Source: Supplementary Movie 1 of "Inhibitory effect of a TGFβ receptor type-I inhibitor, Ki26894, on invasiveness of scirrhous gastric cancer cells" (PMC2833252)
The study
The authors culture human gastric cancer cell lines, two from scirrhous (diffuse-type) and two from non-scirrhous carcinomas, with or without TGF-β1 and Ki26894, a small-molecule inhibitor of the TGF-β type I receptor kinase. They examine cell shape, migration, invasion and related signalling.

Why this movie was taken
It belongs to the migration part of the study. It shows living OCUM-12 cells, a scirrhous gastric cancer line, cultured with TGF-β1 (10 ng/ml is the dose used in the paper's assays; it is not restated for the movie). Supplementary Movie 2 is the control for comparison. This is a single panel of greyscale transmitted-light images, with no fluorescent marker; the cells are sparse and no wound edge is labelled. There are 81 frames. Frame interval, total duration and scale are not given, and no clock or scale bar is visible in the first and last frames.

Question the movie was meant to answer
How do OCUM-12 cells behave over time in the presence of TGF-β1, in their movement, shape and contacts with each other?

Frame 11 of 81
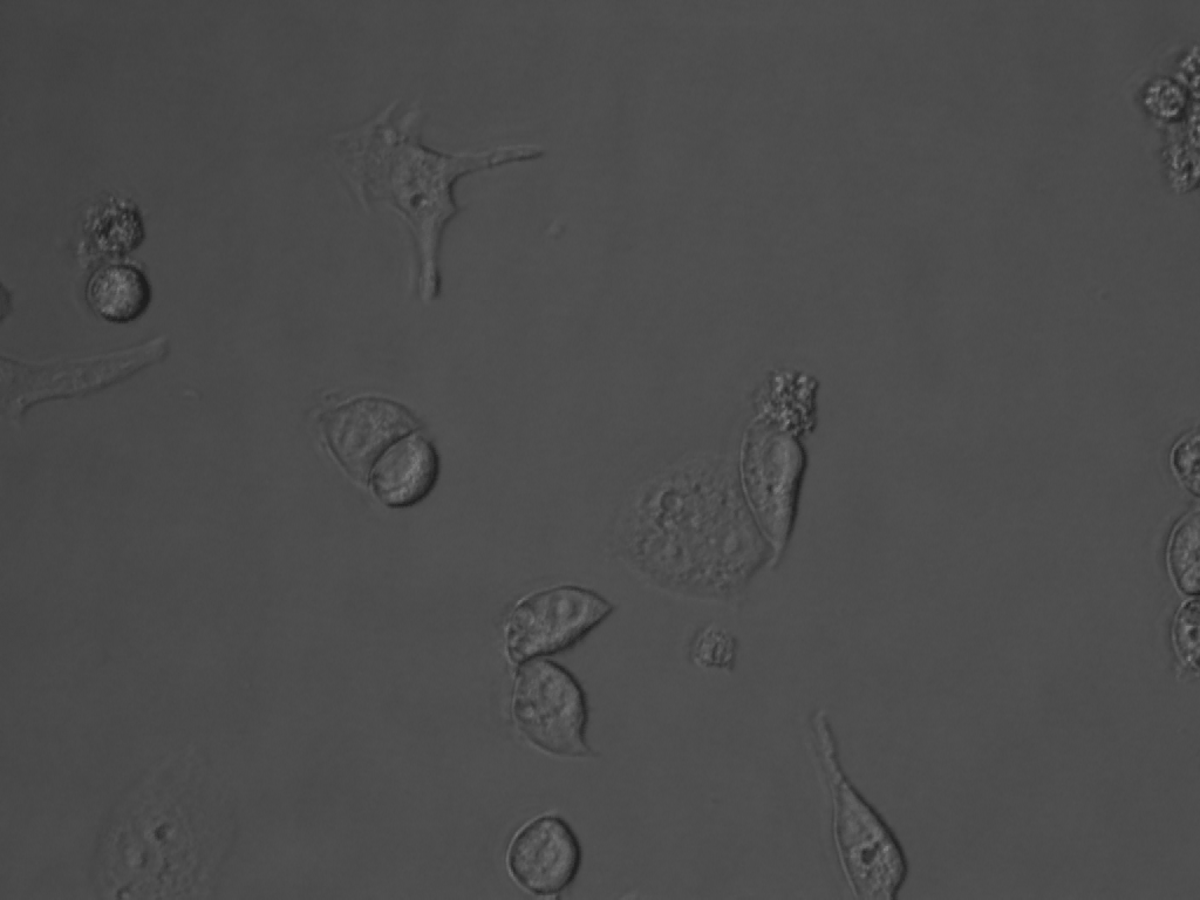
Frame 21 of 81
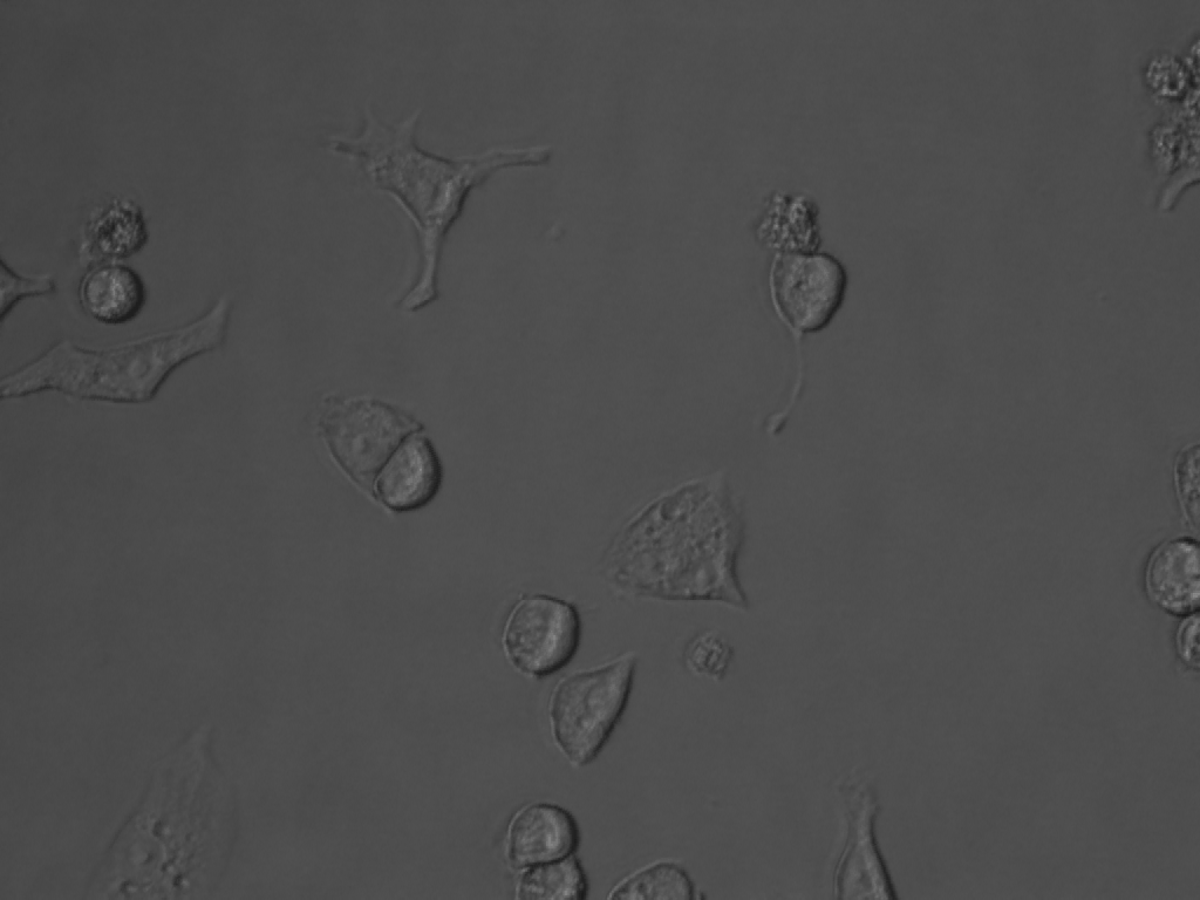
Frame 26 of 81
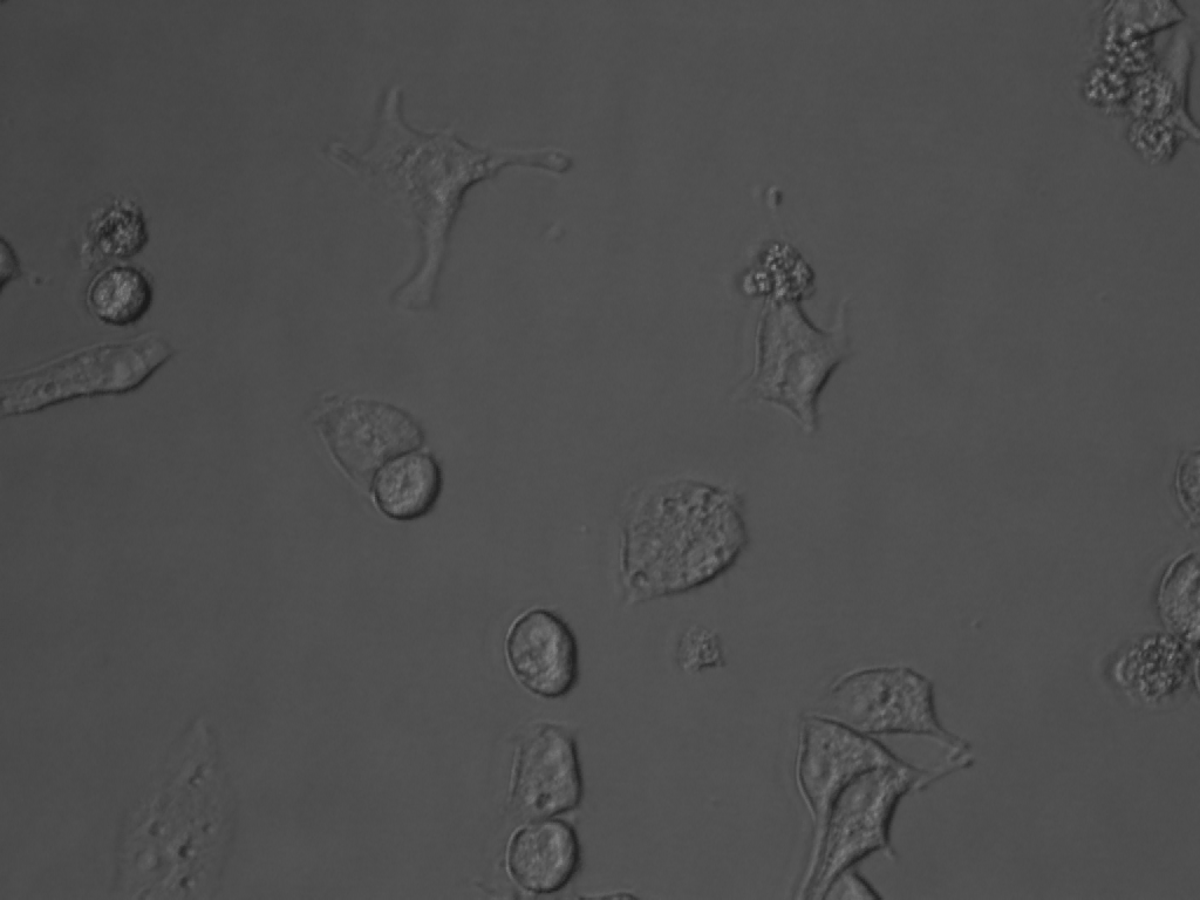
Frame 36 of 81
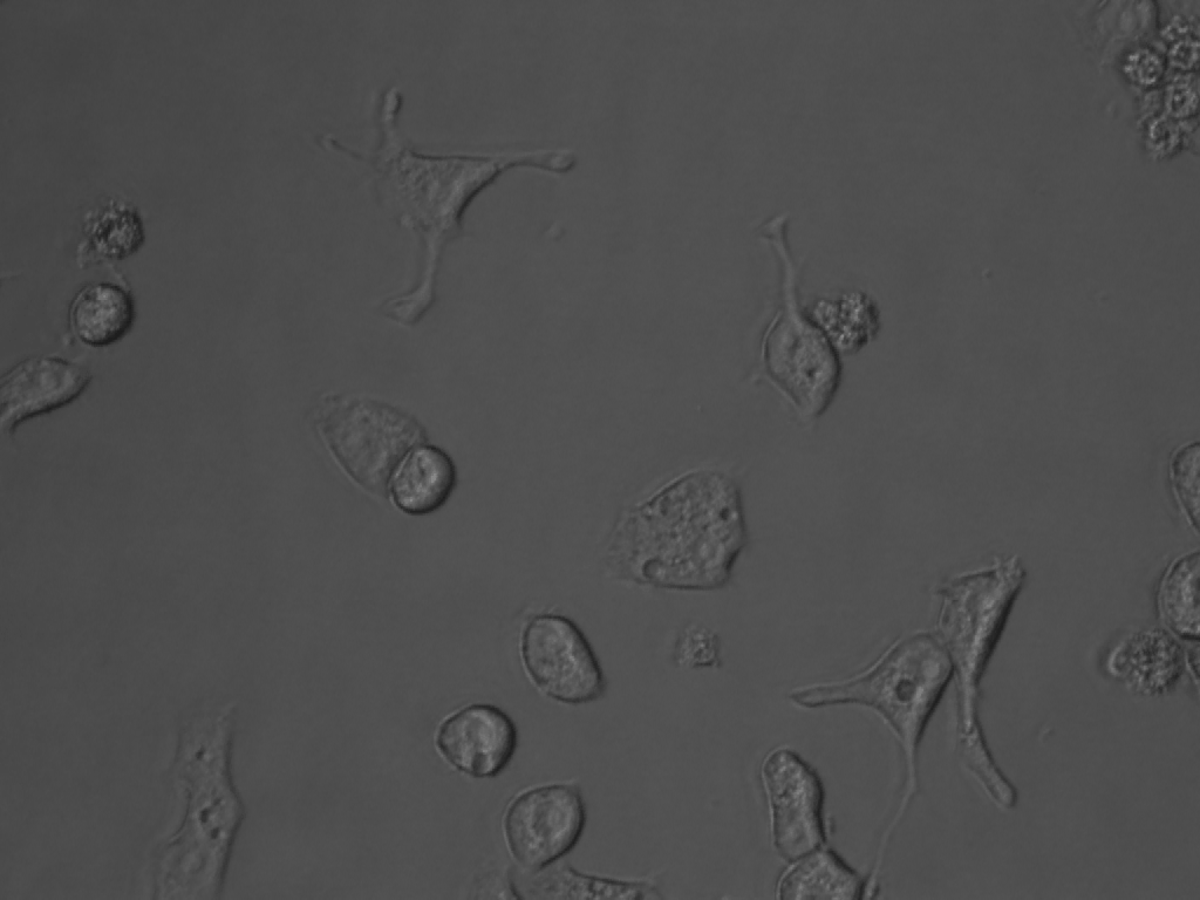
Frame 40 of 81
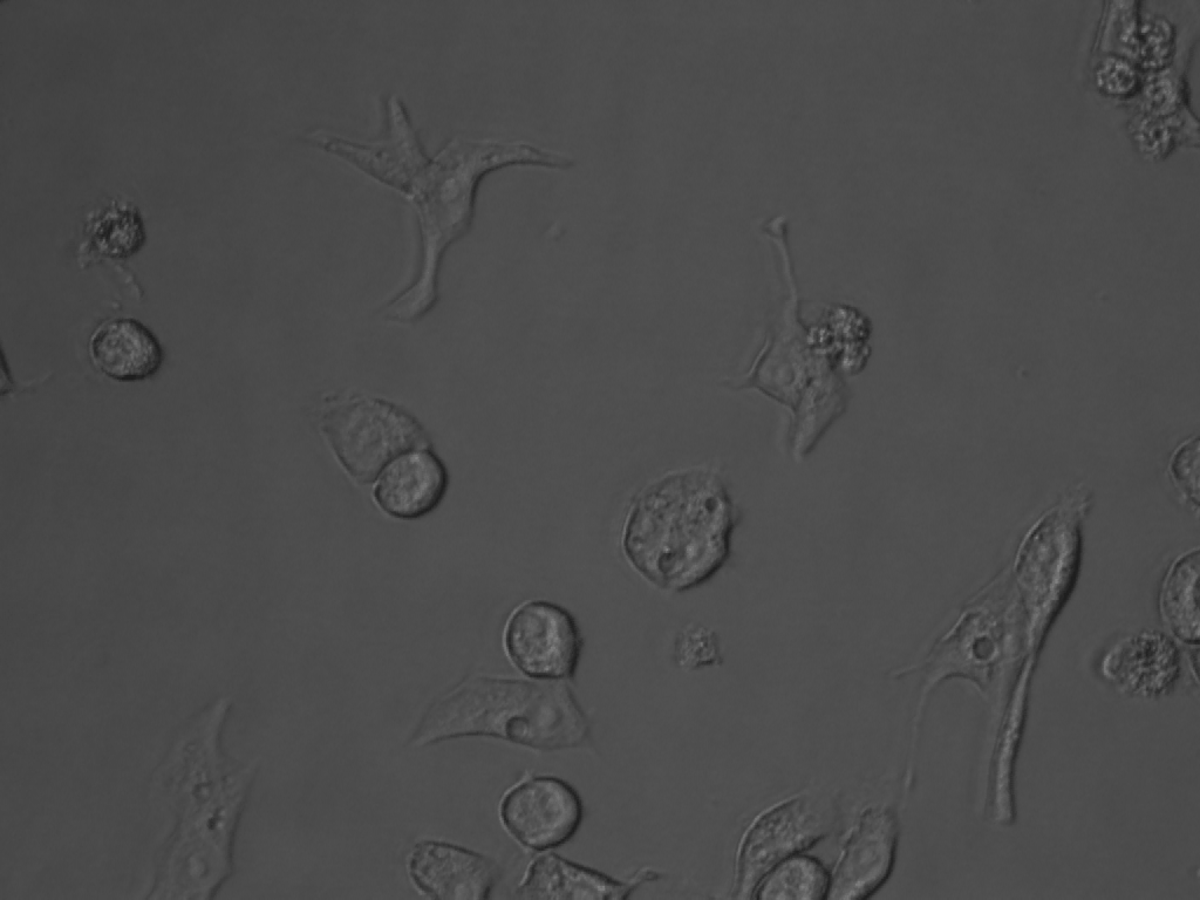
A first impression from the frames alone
Debris shed by one cell lies still, is picked up by a second cell and passes to a third. The body is left behind by the spindle cell by about frame 5-7 and stays in one place to 53. At 55 it looks reoriented while the visible edge of the reversed cell is still just short of it, so a thin lamella or filopodium may already touch it. It moves with the reversed cell at 58-60, lies between two cells at 60-62, sits at the mobile cell's tip at 64-67 and travels with that cell afterwards. Granular remains at the far left and right margins barely move, so this motion is not drift. Non-professional cells can bind and engulf apoptotic debris, but hand-off between motile carcinoma cells without clear engulfment is unusual to see directly.

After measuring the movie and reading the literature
Crawling cancer cells carry and swap dead-cell debris
One clump that looks like dead-cell debris is left behind by a crawling stomach cancer cell, lies nearly still for about 45 frames, is moved by a second cell and ends up with a third, seemingly stuck to the cells' surfaces and not swallowed; this exchange was seen once.

The tests that would show why debris sticks, a death marker, a blocked receptor, or untreated cells meeting debris, cannot be run here. What follows is one exchange in one movie.

Dead cells in culture usually stay where they fell or are eaten. In this movie of scirrhous gastric cancer cells with TGF-β1, one small granular body does neither. It is present at frame 1, so its origin is unseen. It hangs on a side arm of a spindle cell at frames 2-4 and is left behind by 9. With no cell at it, 0 of 45 steps exceed 8 px, although at 23-24 it shifts about 8-9 px and turns without visible contact. At 55 it is drawn to a point facing an arriving cell. From then on cell material surrounds part of it in all 27 frames, and 24 of 27 steps exceed 8 px. It travels with that cell, lies between two cells at 59-62, and stays with the second to 81. A remnant at the left margin is still meanwhile, so drift does not explain it. A 141 px jump at 68-69 is the weakest link; a single body and matching neighbours support continuity.

Carriage happens to other debris too, but not always. Of five pieces that met a live cell, three were carried: this body, the spindle cell's larger cluster, and a pair that dies on screen and is then moved by a passing cell. Two were not: the left remnant, reached by a cell at 77-81, and the right remnant, beside a live neighbour from 26. A vacuolated cell also touches the small body without taking it. Only one piece changed carrier after lying free.

The best explanation, at about 65%, is that debris adheres to the cell surface and goes to whichever cell holds it better. Pushing may contribute. Engulfment is not seen, though overlap at 67 and 69 is unresolved in depth. That the body is dead-cell debris is inferred from its texture. No role for TGF-β can be claimed: remnants in Movie 2 sit still, but no live cell is seen to reach them.

The paper uses the movie for migration only; its whole text and five figures do not mention debris. Its movie legends were unavailable. The nearest work I opened shows neurons and astrocytes pulling and collecting corpses; glia pass dying cells to neighbours, and amoebae carry particles after 24 of 44 contacts. What is left as new is a single relay between carcinoma cells.

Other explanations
Pushing or passive trapping without a bond (about 15%): the body is often at the carrier's front. Against: deformation toward the cell at 55, and following through turns.
Stalled efferocytosis through a specific 'eat-me' bond (about 20%, a form of adhesion, so overlapping): untestable without markers.
Brief engulfment then expulsion (about 7%): overlap at 67 and 69 cannot be resolved in depth; it is outside by 70.
Two different bodies (about 5%): only one is seen at every frame 53-67; the 68-69 jump is the weak point.
Flow, drift or stage shift as the cause of the 55-81 movement (about 3%): the left remnant is still over the same frames. Flow, handling or an unseen lamella may explain the 23-24 turn, which goes against "moves only in contact".
Live fragment or cytoplast (about 5%): no protrusions or sustained self-driven motion at 10-54.

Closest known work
Nearest: PMC3312890 (passages read). Time-lapse of cultured astrocytes and neurons: processes adhere to corpses and gather them; in Video S5 a neuron pulls a dead cell, and an astrocyte later collects both corpses. Same: debris sticks to one cell, is pulled, and ends with another. Differs: brain cells, non-migrating astrocytes, engulfment.
PMC10820749 (passages read): zebrafish retina, dying cells pass from Müller glia to microglia and between Müller cells. Differs: phagocytic cups, in vivo.
PMC6364505 (passages read): Dictyostelium carries particles by unspecific adhesion after 24 of 44 contacts (55%). Differs: amoebae; no exchange in the passages read.
PMC6695441 (opening only): phagocytosis by cancer cells described for decades. PMC3728300, PMC4669715 (openings only): tethering as a step of corpse clearance.
Left as new: one relay of uneaten debris between crawling carcinoma cells.

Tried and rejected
Gap by texture segmentation in all frames: merges in contact, so the zeros in a check are unusable; only 53-54 are valid. First static-debris boxes were misplaced, then redone. A preset contact threshold of 0.05 in a check fell below the body's own background (0.03-0.14) and split 6 against 66 frames, so it was uninformative; the 0 of 45 and 24 of 27 counts use the observed break between 0.14 and 0.30, chosen after seeing the values. The rank correlation in a check (0.80) is not used as a test, because frames are serially dependent. "Carrying is common" was narrowed to 3 of 5. The round cell at left was not counted, as it may be alive. Frames 26 and 27 are nearly identical and later frames differ more than early ones, so timing may be uneven and no speeds are given.

